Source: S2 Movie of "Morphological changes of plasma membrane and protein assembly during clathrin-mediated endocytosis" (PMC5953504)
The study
The authors combine a tip-scanning high-speed atomic force microscope (AFM) with a confocal laser scanning microscope, so that the surface shape of a living cultured cell and the position of fluorescent proteins can be recorded together during clathrin-mediated endocytosis.

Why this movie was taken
It follows a second endocytic protein, epsin, alongside clathrin. Live COS-7 cells (monkey kidney, fibroblast-like) express EGFP-fused clathrin light chain a (green) and mCherry-fused epsin (red); no drug or knockdown is mentioned for this movie. Four labelled panels: EGFP-clathrin (top left), mCherry-epsin (top right), overlay of the two fluorescence channels (bottom left), and AFM (bottom right, greyscale surface topography; the grey scale is not stated, but brighter is conventionally higher). The fluorescence and AFM images are aligned to the same area, 6.0 × 4.5 µm. One frame every 10 s, from 0 to 970 s on the printed clock, in culture medium at 28 °C.

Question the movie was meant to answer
Where and when do clathrin and epsin signals appear and disappear, relative to each other and to changes in the shape of the membrane surface?

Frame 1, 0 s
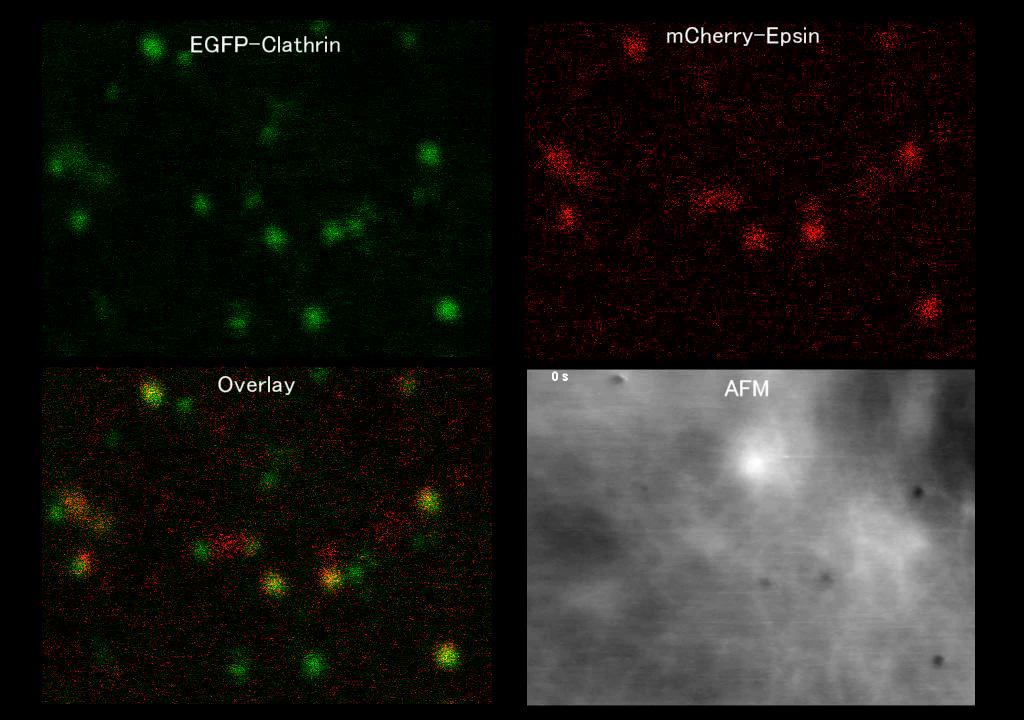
Clathrin-mediated endocytosis takes membrane and receptor-bound cargo into the cell. Adaptors recruit clathrin triskelia to the inner face of the plasma membrane, the lattice curves the membrane into a pit, and scission frees a coated vesicle that soon uncoats. Epsin binds PI(4,5)P2, clathrin and ubiquitinated cargo. From other work, it inserts an amphipathic helix into the bilayer and probably helps bend it. Here the AFM tip traces the outer surface of a living COS-7 cell while EGFP-clathrin and mCherry-epsin report the coat beneath, so the order of protein assembly, pit opening and closure can be compared.

At 0 s the cell already holds coats in a mixture of states. Five small, dark depressions, about 80–140 nm across at half depth, are open pits, and each lies at or close to a spot containing both clathrin and epsin. Other clathrin spots, including two near the lower edge, have little epsin and no visible pit; they could be flat or early coats, closed pits, or internal clathrin structures. At least one spot on the left carries both proteins without a resolvable opening, so co-assembly need not mean an open pit. The tall mound has no strong coat signal and probably reflects underlying cytoskeleton or an organelle. One frame cannot give the order of recruitment.

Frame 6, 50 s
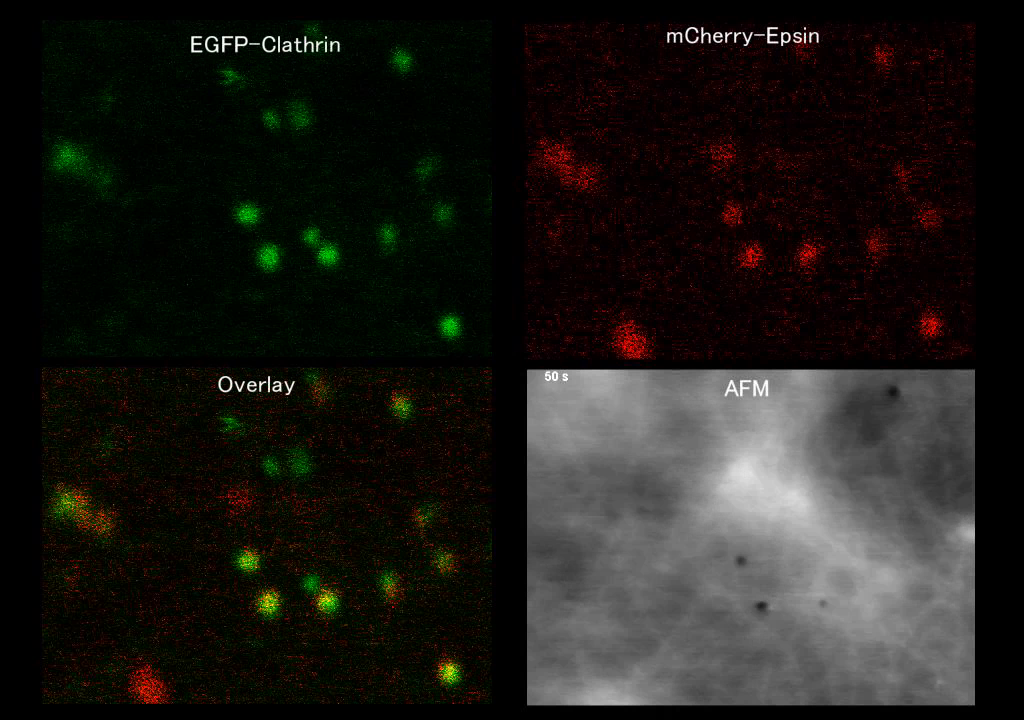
The cell is running individual coats through opening, closure and disassembly out of step with one another. At the upper right, one pit closes between 10 and 20 s, but its coat stays. Epsin fades by about 40 s, while clathrin remains bright until it weakens by 50 s. So here closure comes first, then epsin loss, then clathrin loss, probably as a sealed vesicle uncoats. The lower-right pit closes by 30 s yet keeps both proteins, so closure alone does not release the coat.

Two new pits, one central and one near the upper-right margin, open at sites that already held weak clathrin and some epsin; both signals strengthen as the pits become distinct. One of the two older central pits deepens or widens, while its neighbour narrows by 50 s with its coat intact.

The epsin-poor lower clathrin spots vanish without pits, which favours mobile internal clathrin. A large epsin patch at the lower margin lacks clathrin and may be an internal aggregate.

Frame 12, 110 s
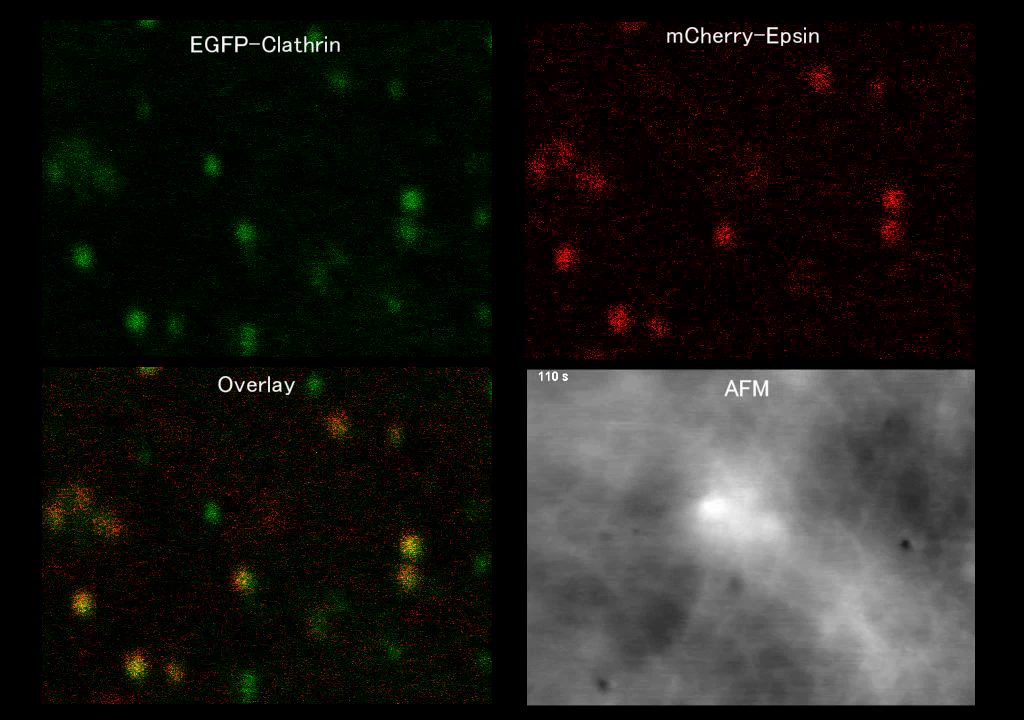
The cell is completing one wave of internalisation while building the next. All four open pits close: the lower central pair by 60 s, the upper-right pit by 70 s and the remaining central pit by 80 s. Their coats stay for roughly another 20 to 50 s. In the pair's right-hand coat, epsin drops to a trace by 100 s while clathrin is still bright, and clathrin is then nearly gone at 110 s. The older lower-right coat also loses epsin first. This strengthens the order closure, epsin loss, clathrin loss, consistent with epsin leaving before the cage is dismantled.

At new sites the coat precedes the opening. Near the right margin, clathrin and epsin build up before a pit appears at 80–90 s and sharpens by 100 s. Lower left, both proteins gather from about 70–80 s, and a nearby pit opens by 110 s. Beside the old central site, epsin reappears strongly at 100 s with weak clathrin; clathrin then rises as a faint dimple forms, probably a new coat rather than the old one reopening.

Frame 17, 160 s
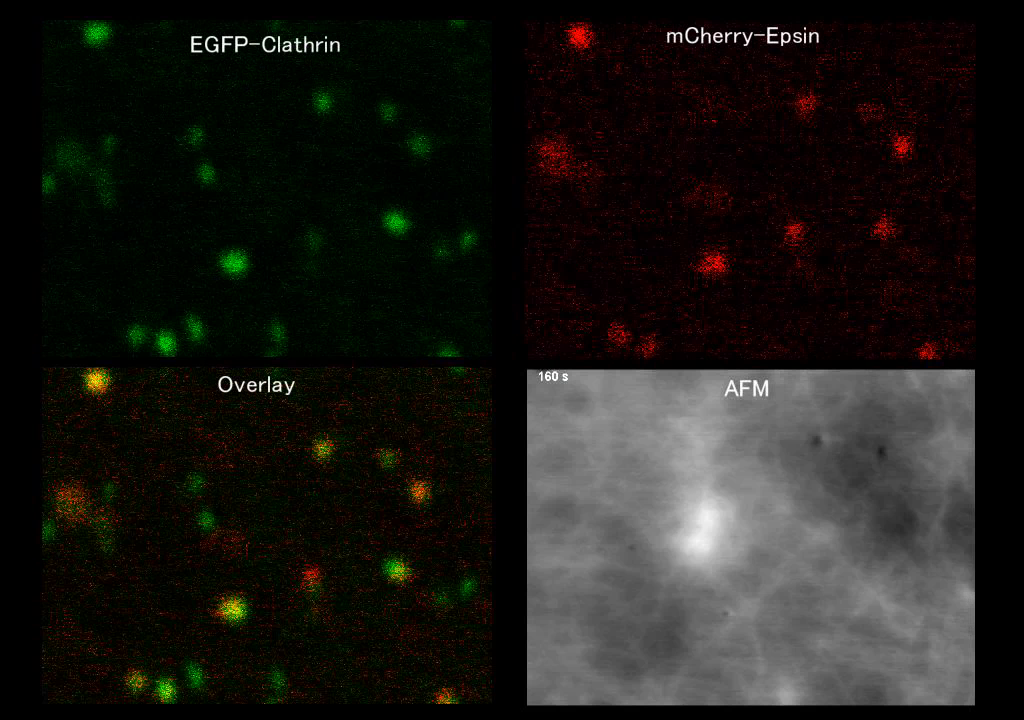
The cell closes the three sites it had just opened and begins opening two more. The right-margin pit is gone by 120 s and the lower-left pit by 140 s, but their coats persist. The central dimple proves to be a true pit: it deepens as clathrin and epsin accumulate, is clearest around 140 s, narrows at 150 s and is almost sealed at 160 s. Both proteins are still strong then, so coat growth spans opening and continues up to closure.

Epsin again leaves first. In the lower of the paired right-hand coats and in a lower-left coat, it drops by 150 s while clathrin is bright, and clathrin then fades by 160 s.

At the upper right, a coat already present at 110 s shows no pit until about 150 s, while its neighbour's faint opening sharpens. Two newer epsin-rich sites, still pit-free, carry relatively weak clathrin, probably reflecting early epsin recruitment through PI(4,5)P2 or cargo. A persistent epsin-poor clathrin spot never opens, so clathrin alone does not predict a pit.

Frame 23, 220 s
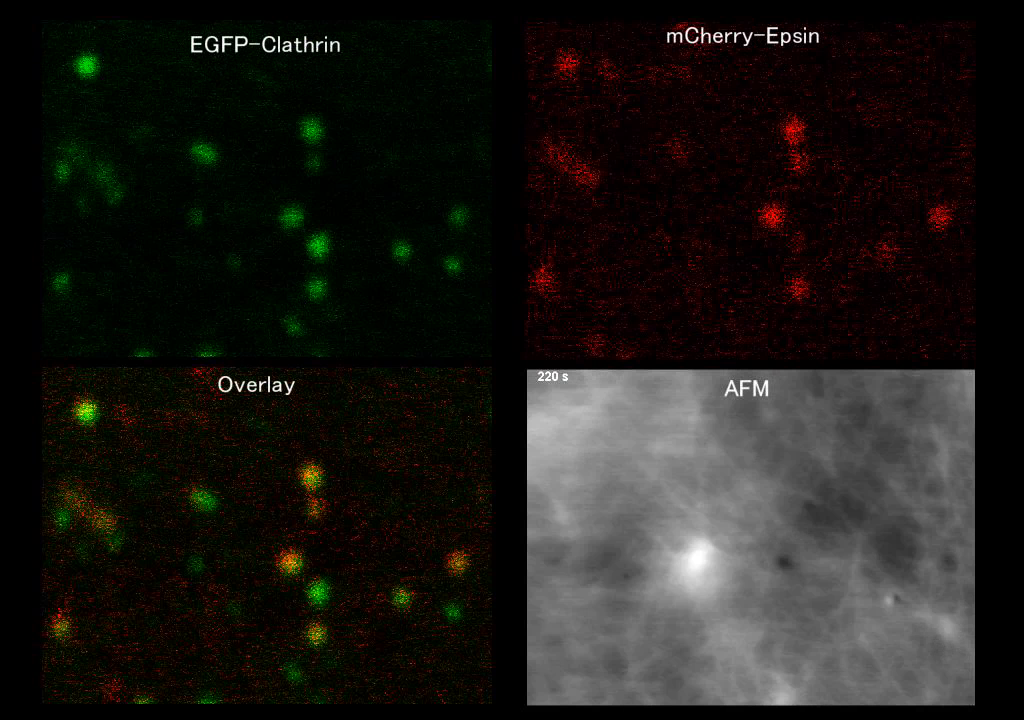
The cell is now sealing pits in a way that shows the membrane working over the coat. At the upper right, the newer pit closes by 180 s under a small, brief bump, and the central pit's coat is capped by another at 180–190 s. In the lower-right coat, a bump sits beside a small opening from about 200 s. These bumps are probably actin-driven folds sweeping over the pit mouth. In both closed coats, epsin then fades ahead of clathrin.

The older upper-right pit widens until about 200 s, gathers epsin, and closes between 210 and 220 s with both proteins still strong.

Beside the mound, clathrin and epsin appear by about 180 s. A pit follows near 200 s and is distinct by 220 s, so assembly leads opening by roughly 20 s; a right-margin coat begins to dimple too. The adjacent epsin-rich site gains clathrin, then loses epsin abruptly by 220 s without a resolvable opening, so epsin loss alone cannot prove pit closure.

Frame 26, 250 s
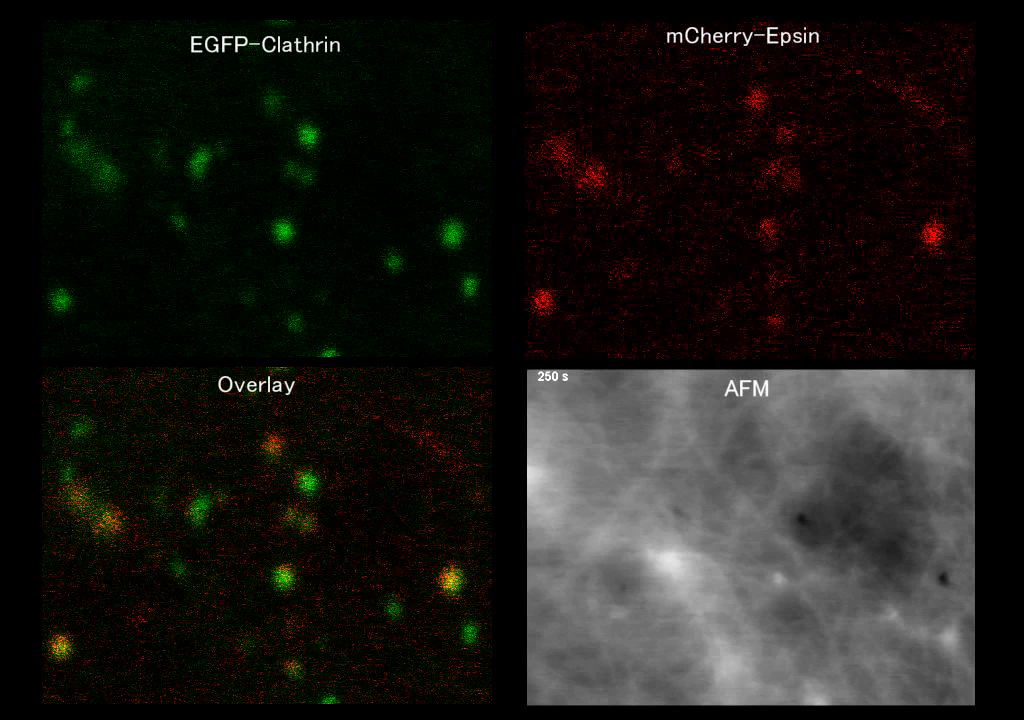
The cell seals the pit beside the mound while two others open further. That pit narrows by 240 s with both proteins still strong; by 250 s a small bump has replaced it, and epsin has dropped while clathrin stays bright. The lower-right opening is also gone by 240 s, leaving only its bump, as in earlier capped closures. Its epsin had already fallen by nearly half at 220–230 s, while a narrow mouth was still resolved, so closure does not always come first. The right-margin pit sharpens as both proteins accumulate.

Below the closed upper-right coat, an epsin-rich, clathrin-poor site opens into a distinct pit by 250 s. This supports such sites being early coats, and another has appeared above it.

Disassembly otherwise keeps its order. The closed upper-right coat has lost most of its epsin by 250 s, about 30 s after sealing, but remains rich in clathrin. The coat that lost epsin by 220 s without a visible pit loses clathrin within 10 s, suggesting uncoating after an opening too small or brief to resolve.

The mound flattens and spreads into a ridge, probably cytoskeleton or an organelle shifting beneath the membrane.

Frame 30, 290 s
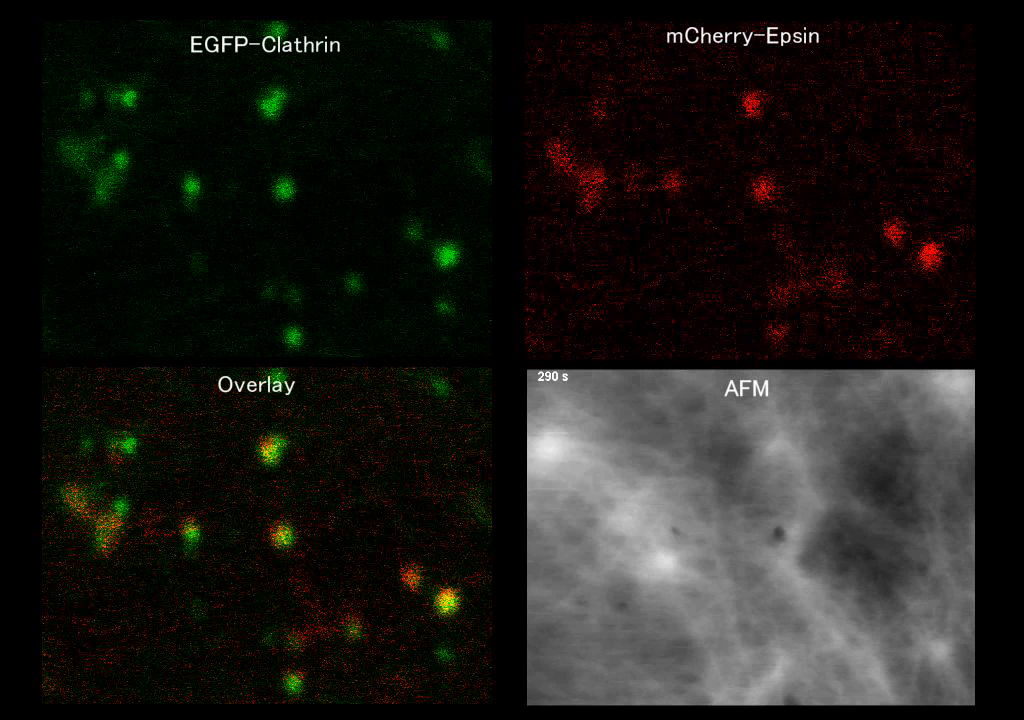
The cell is finishing neighbouring endocytic events independently, even within a few hundred nanometres. The pit that opened by 250 s below the upper-right coat belongs to the right-hand of two adjacent coats. It is almost sealed by 260 s, loses epsin by 270 s and clathrin by 280 s. The left-hand coat gains epsin, opens by 270 s and widens by 290 s with both proteins present, so coats only a short distance apart keep separate timing.

The coat beside the mound and the closed upper-right coat lose clathrin by 260 s, just after their epsin dropped, consistent with rapid uncoating. The right-margin pit shrinks to a tiny opening at 270–280 s and is gone by 290 s, with both proteins still strong; an epsin-rich, clathrin-poor site appears next to it by 280 s.

The epsin-rich upper site gains much clathrin without a visible pit, supporting early epsin recruitment. A faint lower-left depression lacks a clear coat and may be clathrin-independent.

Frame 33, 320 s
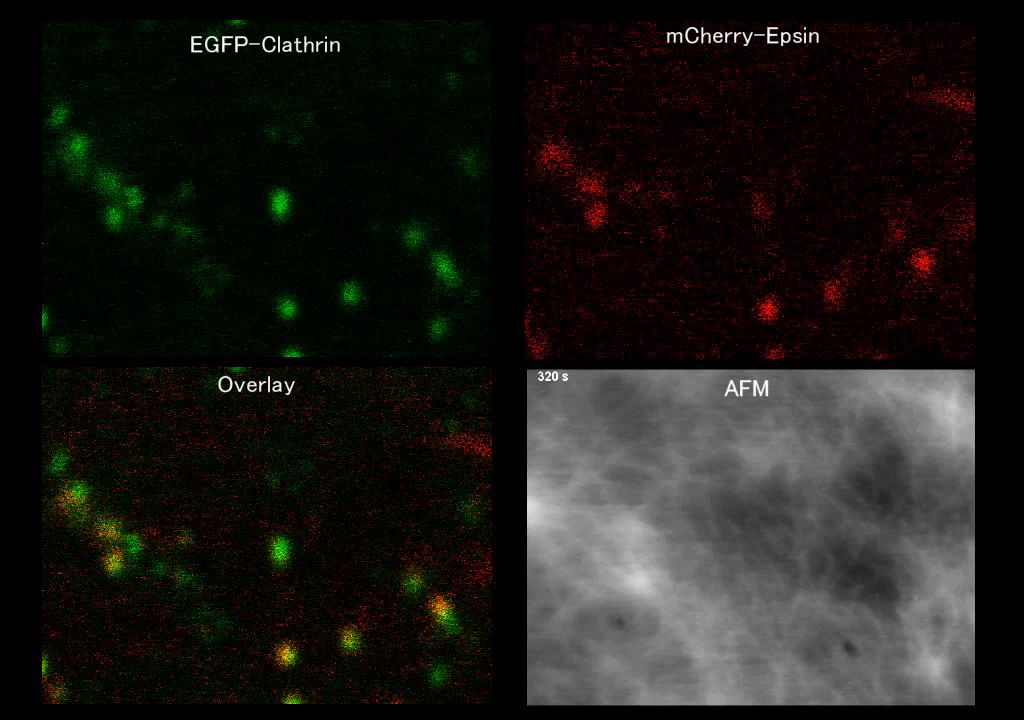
The cell seals its central pits and opens another from a preassembled coat. The pit that was widening at 290 s is gone by 300 s, but its coat keeps epsin through 310 s and drops to a trace only by 320 s, with clathrin still bright. A smaller pit to its left also closes by 300 s; its coat, already low in epsin, fades between 310 and 320 s. The order of closure, epsin loss and then clathrin loss holds.

The upper coat without a visible pit loses epsin abruptly by 300 s and most of its clathrin by 310 s. A bump stood near this site, so a fold may have hidden its mouth.

At the lower right, clathrin and epsin precede a pit that is faint at 300 s and distinct by 310 s. Nearby, diffuse epsin condenses into a compact spot as clathrin rises, probably a maturing, still unopened coat.

The lower-left pit sharpens but still lacks a matching coat, which strengthens the case for a clathrin-independent opening.

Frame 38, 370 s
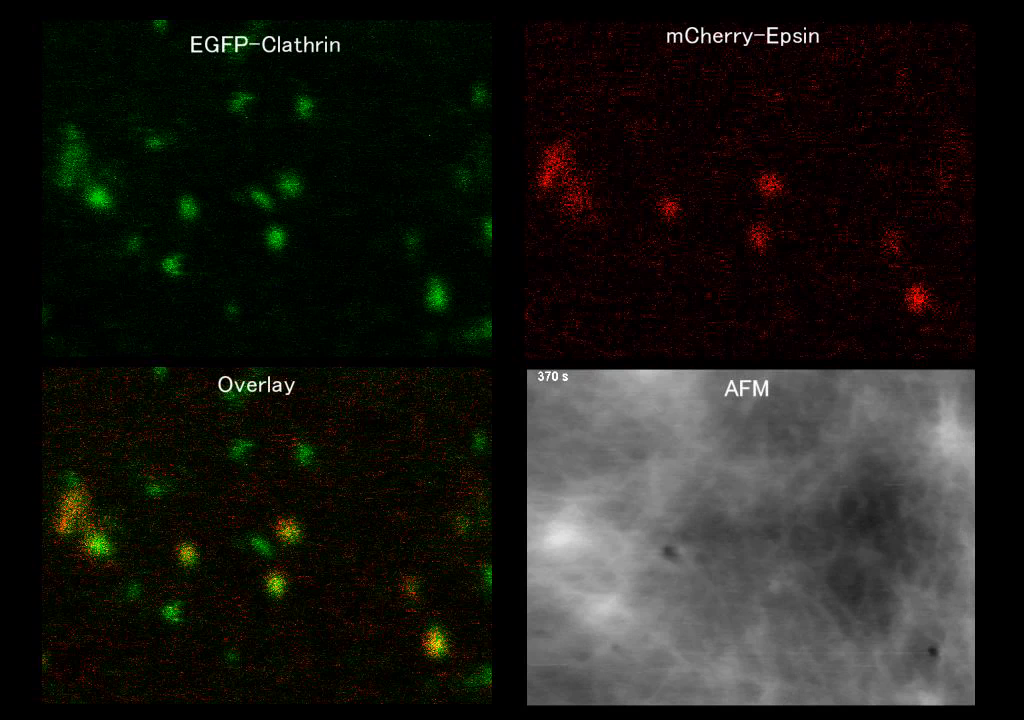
The cell clears two older coats and opens three more sites. The distinct lower-right pit seals by 340 s; its coat loses epsin at 360 s while weak clathrin remains, and both are nearly gone by 370 s. Its compact neighbour loses epsin by 330 s and clathrin by 340 s without ever opening visibly, so it was either abortive or its opening was missed.

Where the old central coat was fading, epsin recovers at 330 s and clathrin later, probably a fresh coat reusing the site. Its pit is faint at 340 s, distinct at 350–360 s, then replaced by a small bump at 370 s with both proteins still present, another capped closure. Left of centre, epsin with weak clathrin at 340 s precedes a pit that is clear by 360 s.

At the right-margin coat that had sealed without losing its proteins, a pit is faint at 320 s, clear by 330 s and largest around 360 s. The clathrin there is elongated at 320–340 s, so a second coat probably matures beside the first, although reopening of the same pit cannot be excluded.

The coat-free lower-left pit shrinks by 330 s to a lingering faint dimple.

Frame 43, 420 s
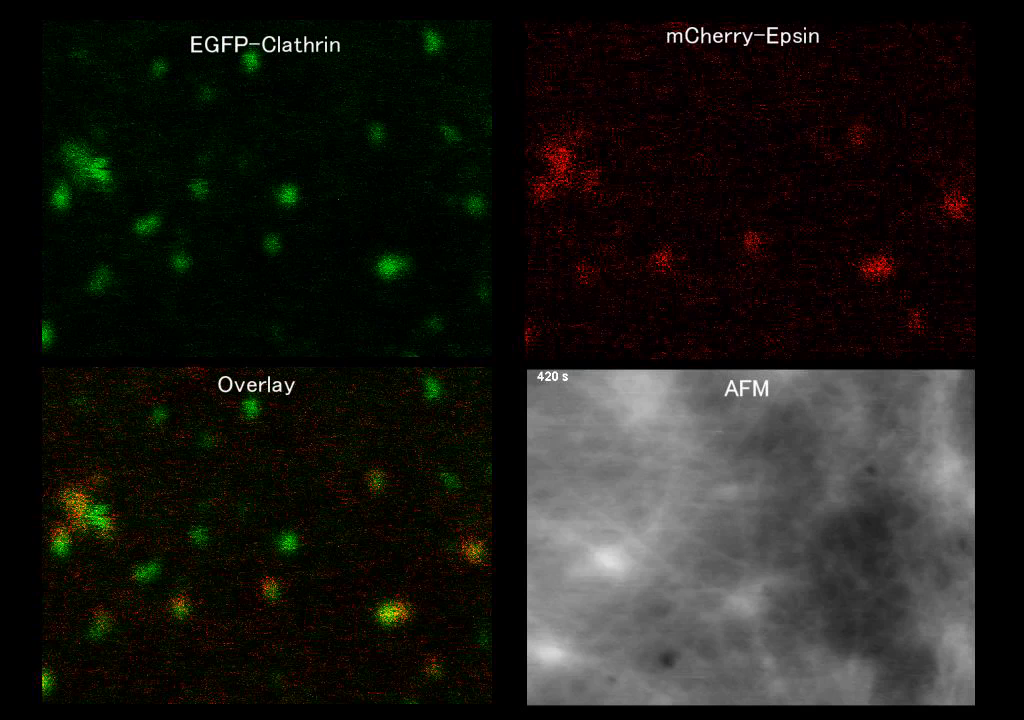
The cell finishes its three open pits, with closure still preceding coat loss. The lower-right pit is gone by 380 s; its coat loses epsin by 390 s and clathrin by 400 s. The central coat capped at 370 s follows the same schedule. Left of centre, a second small pit opens by 380 s below the first, where epsin has just joined existing clathrin. The first closes by 390 s, the second by 400 s; epsin then drops while clathrin persists, and both coats largely clear by 410 s.

The upper central coat keeps both proteins without a visible pit, then loses epsin by 420 s while clathrin stays bright.

New coats assemble: epsin returns at the emptied central site ahead of clathrin, and the epsin-rich right-hand coat gains much clathrin, still without a clear opening. Small pits appear by 420 s at coats at the upper right and right margin. A broader lower-left depression has no coat centred on it, so it may be clathrin-independent.

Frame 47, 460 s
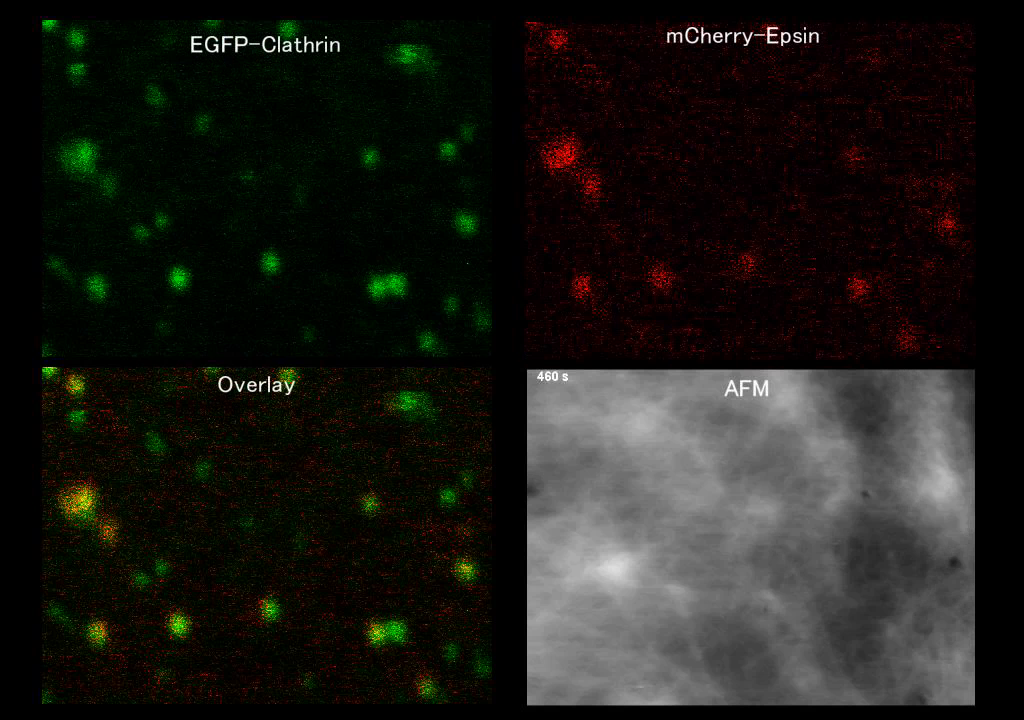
The cell opens and seals two coated pits left of and near centre, while two right-hand pits remain open. The coat-free lower-left depression disappears by 430 s as a separate pit opens about 0.6 µm away, over a coat already containing both proteins. This pit deepens through 450 s and is gone by 460 s. The central pit opens alongside it as the neighbouring bump shifts aside, and has almost closed at 460 s. Both coats are rich in clathrin and retain epsin, so they are probably newly sealed but not yet disassembling.

The upper-right pit stays small throughout, whereas the right-margin pit becomes sharper, so opening time varies between coats.

The upper central coat loses nearly all its clathrin by 430 s, right after epsin. The large right-hand coat resolves into two neighbours, and only the left keeps strong epsin at 460 s, suggesting independent maturation. The lower-left coat gains epsin, then clathrin, still without a visible pit.

